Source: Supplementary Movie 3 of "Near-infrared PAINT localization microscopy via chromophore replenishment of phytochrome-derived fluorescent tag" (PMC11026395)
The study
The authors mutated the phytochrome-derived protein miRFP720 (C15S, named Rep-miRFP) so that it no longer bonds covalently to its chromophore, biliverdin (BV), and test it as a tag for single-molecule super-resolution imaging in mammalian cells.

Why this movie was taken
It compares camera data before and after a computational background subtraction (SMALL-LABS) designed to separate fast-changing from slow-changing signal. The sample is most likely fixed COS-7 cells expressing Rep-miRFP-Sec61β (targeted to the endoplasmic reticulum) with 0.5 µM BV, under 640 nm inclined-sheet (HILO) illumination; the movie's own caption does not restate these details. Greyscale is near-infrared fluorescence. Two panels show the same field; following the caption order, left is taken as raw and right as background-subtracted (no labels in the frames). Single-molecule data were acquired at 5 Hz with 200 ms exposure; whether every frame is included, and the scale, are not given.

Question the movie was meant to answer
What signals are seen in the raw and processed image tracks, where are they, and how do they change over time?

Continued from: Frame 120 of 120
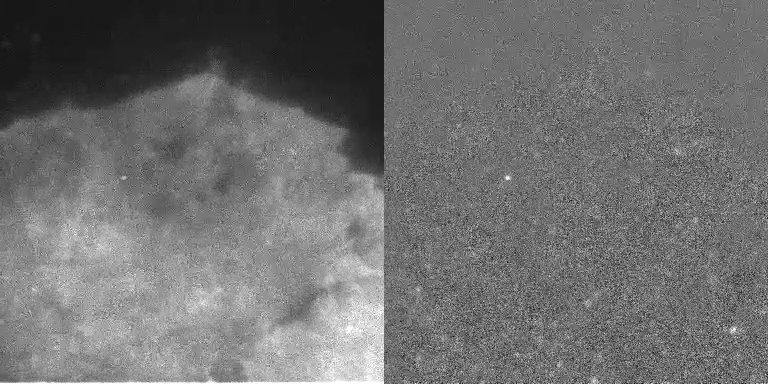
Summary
Rep-miRFP, probably on the ER membrane protein Sec61β in a fixed COS-7 cell, should fluoresce only while its pocket holds biliverdin. Without the covalent bond, a bleached chromophore could in principle leave and be replaced. The recording lasts about 24 s if no frames were skipped. Throughout, a broad glow fills the cell, stays within a few percent and shows no ER network; much of it is probably biliverdin stuck nonspecifically in the cell, with out-of-focus tags and autofluorescence. Above it, sparse emitters switch on and off independently at mostly fixed places, as expected for immobilised ER protein. About 130 bright bursts were counted; most last one to three frames (about 0.2–0.6 s), but some persist: one from frame 38 to 44, another from 46 to 57 (about 2.4 s). Lulls near frames 31, 67 and 91 and after 111 were followed by new bursts, and tags still light at frame 120, so usable emitters were not exhausted. Binding or dark-state recovery could start bursts; unbinding, blinking or bleaching could end them.

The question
The movie answers this clearly for what is seen, where and when, but only partly for what the signals are. The raw track is dominated by steady cellular glow, brightest at the lower right, with only the strongest bursts visible (frames 23, 36, 59 and 120). The processed track removes most of that glow and leaves compact, transient spots, roughly ten times denser inside the cell than outside and scarce over the dim central area that may be the nucleus. Bright spots coincide in both tracks, so subtraction did not create them; fainter ones are less certain, given noise and compression. Subtraction also makes some long-lived emitters look weaker than they do in the raw data (frames 44 and 55–57). Different sites light over time while the glow persists. Molecular identity, biliverdin exchange and ER structure are not established; association with the cell is not proof, because the study's own control shows biliverdin lighting permeabilised HeLa cells nonspecifically.

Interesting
1. Some sites re-emit at exactly the same place: one lower-left site shone at frames 32–36, 49–53 and 56–58, a low central one at 27 and 30, and one in the right cytoplasm at 95 and again at 99–100. Such close matches exceed chance (good confidence in one tag, low in mechanism). Gaps below a second favour blinking, since in related miRFPs biliverdin goes on rearranging in the pocket for minutes (PMC8570541); the 2.4 s gap is more open. Varying biliverdin concentration should change dark gaps between binding events more than blinking gaps.

2. Emitters appear outside the cell, including a very bright one at 19–20. Biliverdin or stray tag on glass is likely but unproven (moderate confidence). Cell-free coverslips and untransfected fixed cells, each with and without biliverdin, would show how much of the bursts and of the glow is nonspecific.

3. A right-cytoplasm site stayed weak over frames 79–81, jumped to more than twice the brightness at 82–83, then went dark by 84. Rapid blinking, a changing chromophore environment or a second tag could cause this (low confidence). Faster imaging of sparse purified tag, with step analysis of unscaled intensities, could separate these.

